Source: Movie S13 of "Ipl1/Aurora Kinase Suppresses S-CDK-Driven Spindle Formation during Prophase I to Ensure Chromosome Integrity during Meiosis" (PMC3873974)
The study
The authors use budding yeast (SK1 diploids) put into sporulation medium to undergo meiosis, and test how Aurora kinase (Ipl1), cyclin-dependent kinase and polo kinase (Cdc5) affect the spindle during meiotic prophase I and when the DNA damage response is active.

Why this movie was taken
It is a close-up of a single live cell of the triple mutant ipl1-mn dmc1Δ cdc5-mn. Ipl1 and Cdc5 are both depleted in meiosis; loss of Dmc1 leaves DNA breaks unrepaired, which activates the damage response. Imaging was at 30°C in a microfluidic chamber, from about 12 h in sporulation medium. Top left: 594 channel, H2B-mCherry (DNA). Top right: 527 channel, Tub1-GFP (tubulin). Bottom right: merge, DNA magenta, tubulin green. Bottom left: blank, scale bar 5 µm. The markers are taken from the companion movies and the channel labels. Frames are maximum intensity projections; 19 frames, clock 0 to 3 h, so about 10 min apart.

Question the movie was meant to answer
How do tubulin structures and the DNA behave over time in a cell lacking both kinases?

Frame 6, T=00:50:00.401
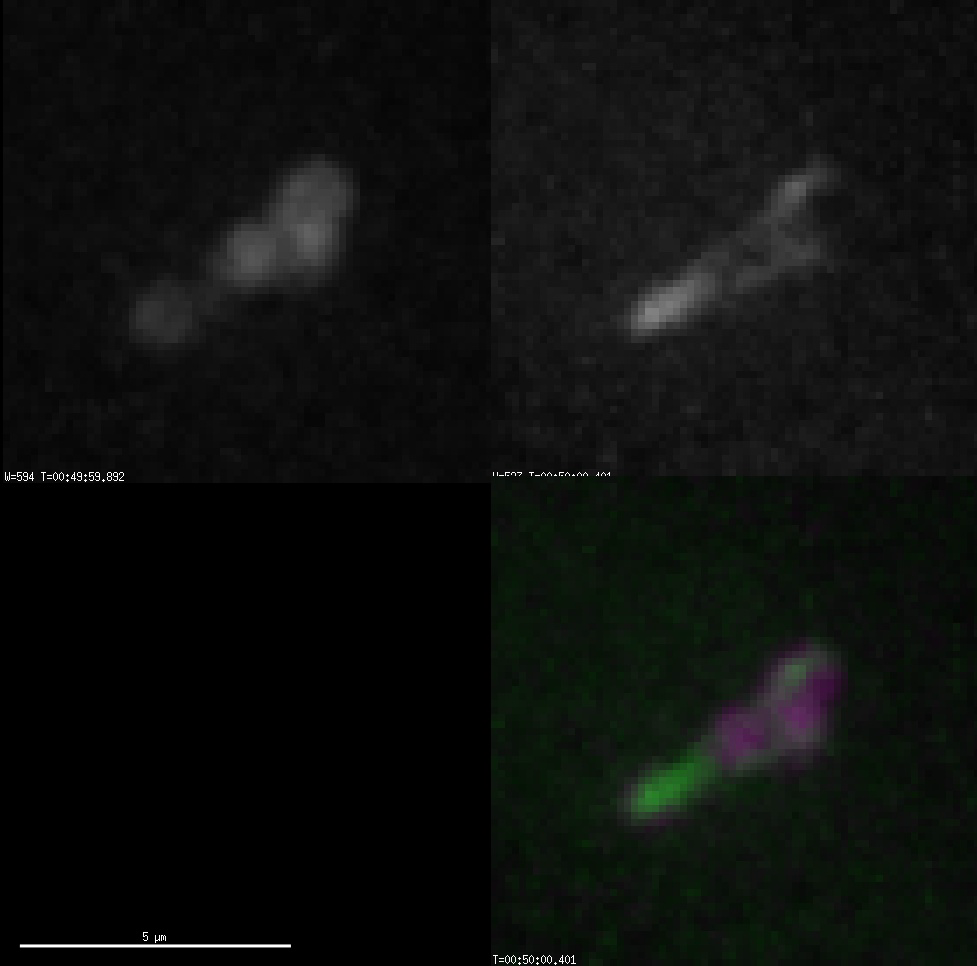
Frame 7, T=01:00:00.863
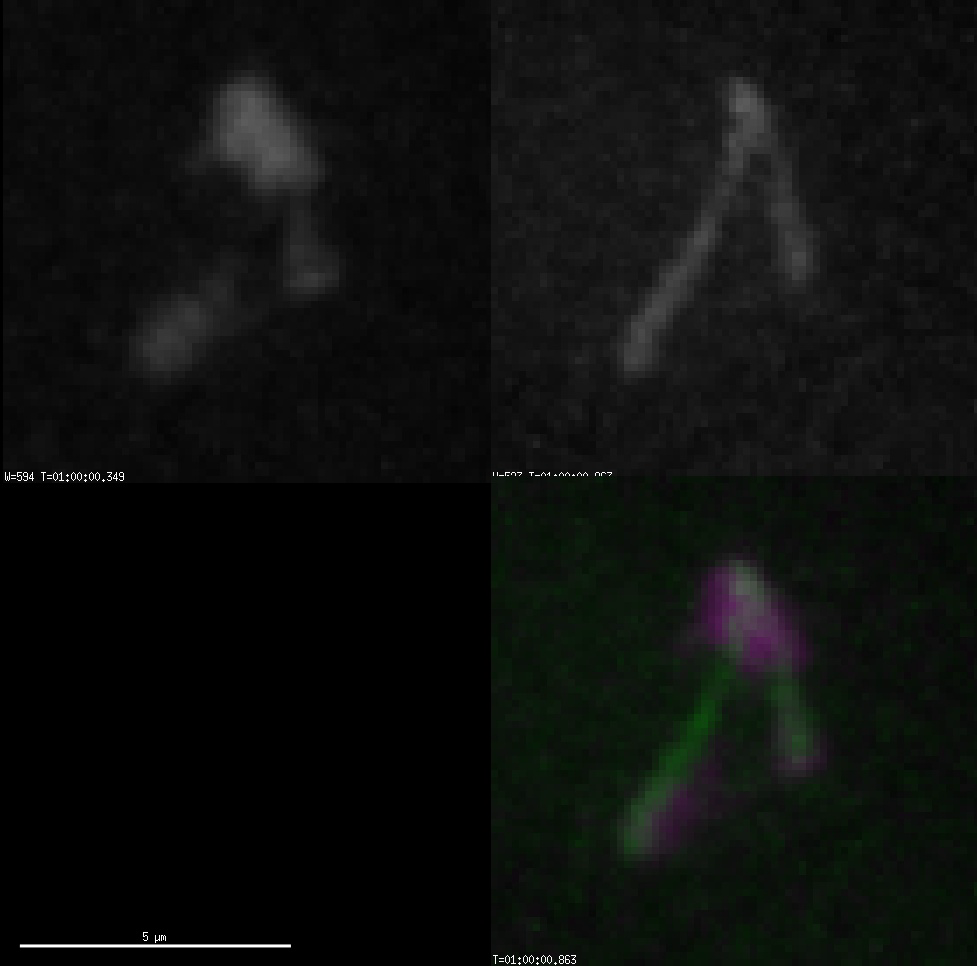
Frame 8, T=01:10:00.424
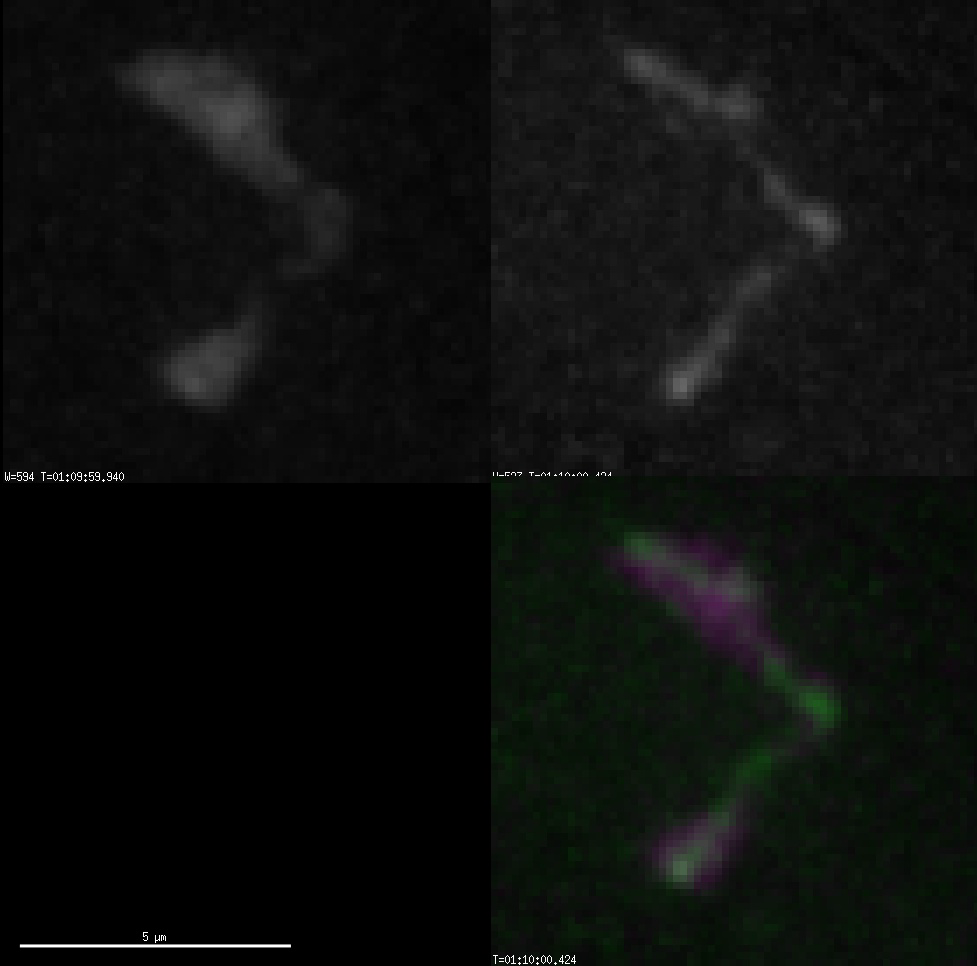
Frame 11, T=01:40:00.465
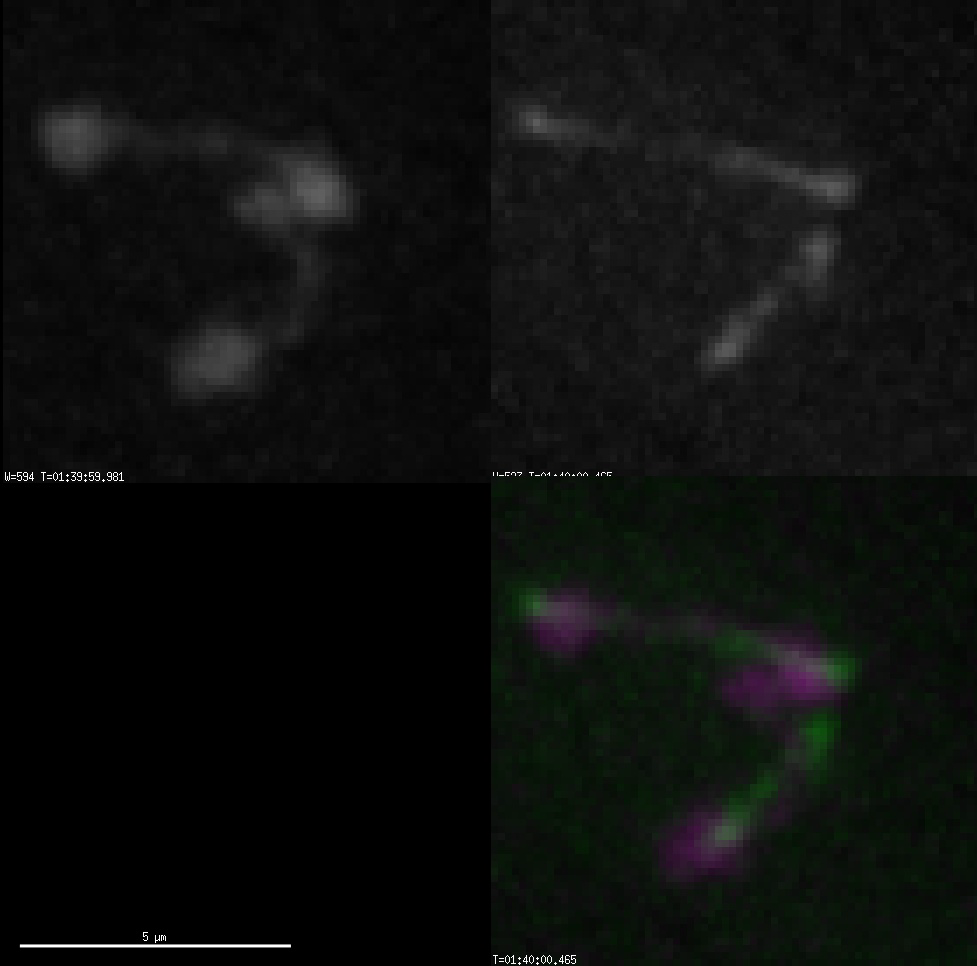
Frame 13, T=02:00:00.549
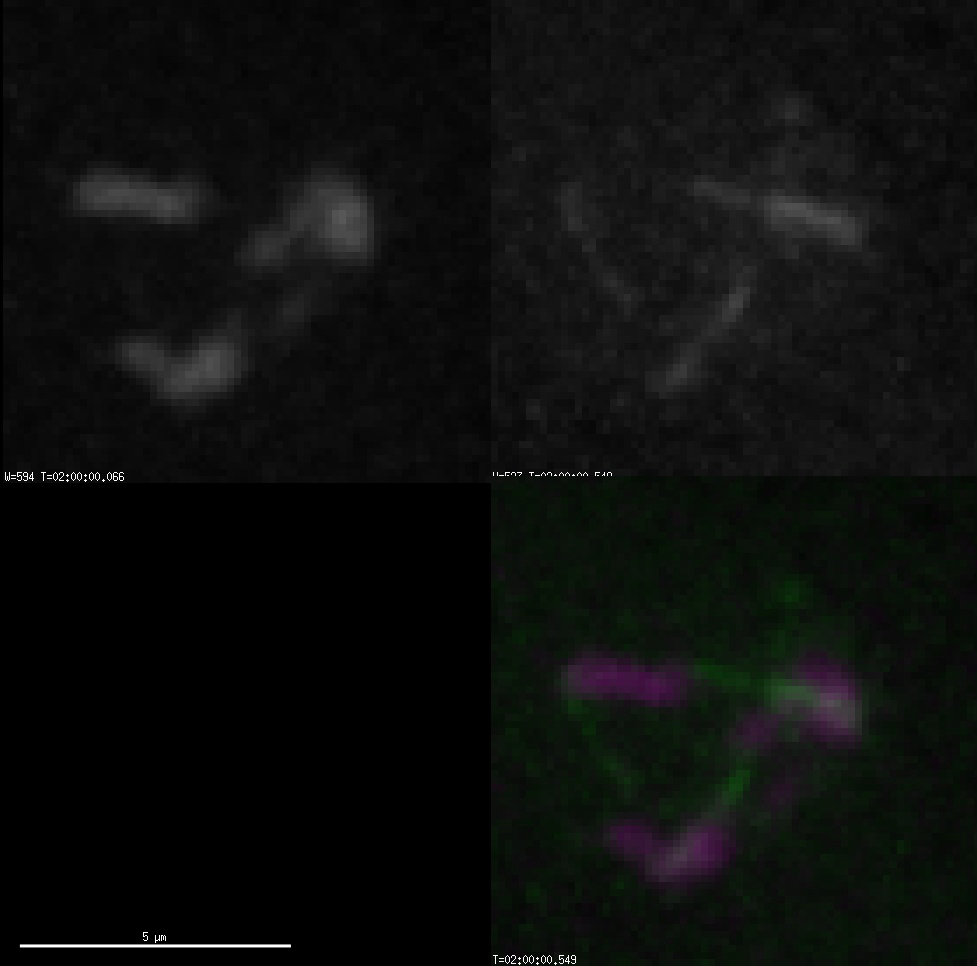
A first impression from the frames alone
A second spindle-like array forms inside one chromatin mass and elongates while the first bundle is still present. Seen: two tubulin foci about 1.1 µm apart in the upper mass at 1:20 move to about 3.4 µm and then 5.6 µm by 1:40, stretching the H2B into two lumps joined by a strand, while a separate lower bundle persists. Established: two spindles in one yeast nucleus are normal for meiosis II, but a dmc1Δ damage arrest plus Cdc5 depletion should prevent entry into the divisions. Inference: the cell may have reduplicated poles without a proper first division, or slipped through arrest into a meiosis II-like programme. Smooth elongation here contrasts with the earlier reversals, suggesting that chromatin links or regulation had changed.

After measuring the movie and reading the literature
Extra spindles follow DNA separation in arrested yeast
In one yeast cell that broken DNA should hold before division, a short spindle-like bar inside one separated DNA mass lengthens and stretches that DNA; two other cells from the same recording look similar, but whether this is a true second division was not tested.

What could not be tested comes first: these movies have no marker for poles, securin or cyclins, and no time-matched ndt80Δ control of this strain. Meiosis II is therefore an inference.

The first reader saw a second spindle-like array form inside the upper chromatin mass and elongate. The array is real. At 1:20 two foci lie 1.1 µm apart on the DNA, 19-21 background SD high with a clear dip between; they are 3.4 µm apart at 1:30 and 5.6 µm at 1:40, and the DNA stretches into two lumps and a strand. But a 1.9 µm bar is already present at 1:10, so it shortens before lengthening and starts earlier than stated. A dim bundle joins it to a third spot. Forked arrays exist at 0:10 and 0:50-1:00. By 1:50 it has come apart.

The companion field S12 has two cells with a compatible sequence. In one, a straight spindle elongates, its middle dims, and bars at both ends then lengthen. In the other, one spindle makes two masses, each has a bar, and four masses remain when tubulin vanishes. So the order is seen in 3 cells; the S12 pair was chosen because they divided, out of about 25 nuclei, and identical clocks suggest S12 and S13 are one run. Several details speak against a normal meiosis II: paired foci were resolved in an S12 bar at one frame only, bars carry chromatin mainly at one end, the left-edge cell shows a joined Y-like figure, and masses are unequal. I did not see stable separated masses with new bars in sampled frames of S11, S7 or S4, but S7 and S4 were imaged earlier and my mass count did not discriminate the fields.

I put a second-division-like round at about 50% and the authors' multipolar spindle without a second division at 40%. Both could hold in one cell.

The source labels S13 'nuclear separation and multipolar spindles' and says spindles elongate, then disassemble with separated masses. Fig. 8E,F gives only a still and spindle fraction. It reports low Cdc5 and Clb1 at 10-12 h in dmc1Δ strains, which makes late escape plausible. Re-formed spindles at about meiosis II are known in Cdc14-pathway mutants. What is left as new is the order of events in three cells. Decisive tests: Spc42 foci and Pds1 in these cells, and the triple mutant in ndt80Δ at 12 h.

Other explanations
A. Multipolar spindle from extra or separated poles, one arm elongating, no second division: about 40%. For: V/triangle at frame 2, forks at 6-7; V/triangles in S7; authors' legend 'multipolar spindles'; Ipl1 role in SPB cohesion cited by source; Y figure in the S12 left-edge cell. Against: two S12 cells look bipolar first, then have bars at separate masses. Not separable from the best reading without pole markers.
B. Fragments or bends of one broken anaphase array: about 8%. For: dim link to the bar at frames 8-9; S12 bright ends at frames 7-8 could be remnants of the first spindle. Against: two foci on one mass separate from 1.1 to 5.6 µm with stretched H2B.
C. Cytoplasmic microtubules or overlap in projection: about 2% for frames 9-11. For: maximum projections; late arcs run off chromatin. Against: foci lie on or at the edge of H2B that stretches along the bar.

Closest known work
Nearest: PMC3873974 (source, opened): same cell, multipolar spindles and separated masses. Left as new: only the order, i.e. DNA separation, then bars at separate masses, in 3 cells. It cites refs 23 and 24 for multipolar spindles after Ipl1 depletion in ndt80Δ; these were not found in the open search and not opened.
PMC5266553 (opened, passages): Cdc14 needed for SPB re-duplication; spindles re-form at the presumptive time of meiosis II in some cdc14-1, slk19Δ and spo12Δ cells. Same: a later round of spindle formation. Differs: no Ipl1/Cdc5 depletion, no damage arrest.
PMC10621906 (opened, passages): states anaphase I spindle persists in slk19Δ/spo12Δ. Differs in genotype.
PMC8533733 (search abstract only): Cdc5 overproduction partly alleviates checkpoint delay in zip1Δ; opposite change in Cdc5.

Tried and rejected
H2B mass count per field did not separate strains (small masses 2-5 in S12, 1-3 in S11, 3-7 in S7, 3-5 in S4) and did not pick out divisions visible by eye: neither support nor evidence of absence. Skeleton ends agree with forks at frames 2, 6, 7 but give spurious ends in dim arrays; not used as pole counts. S12 peak finder: two foci in a bar only at frame 10. Automatic peaks failed at S13 frames 15-16. Bleaching as cause of tubulin loss is not favoured, by eye only: other S12 cells stay bright to frame 19.

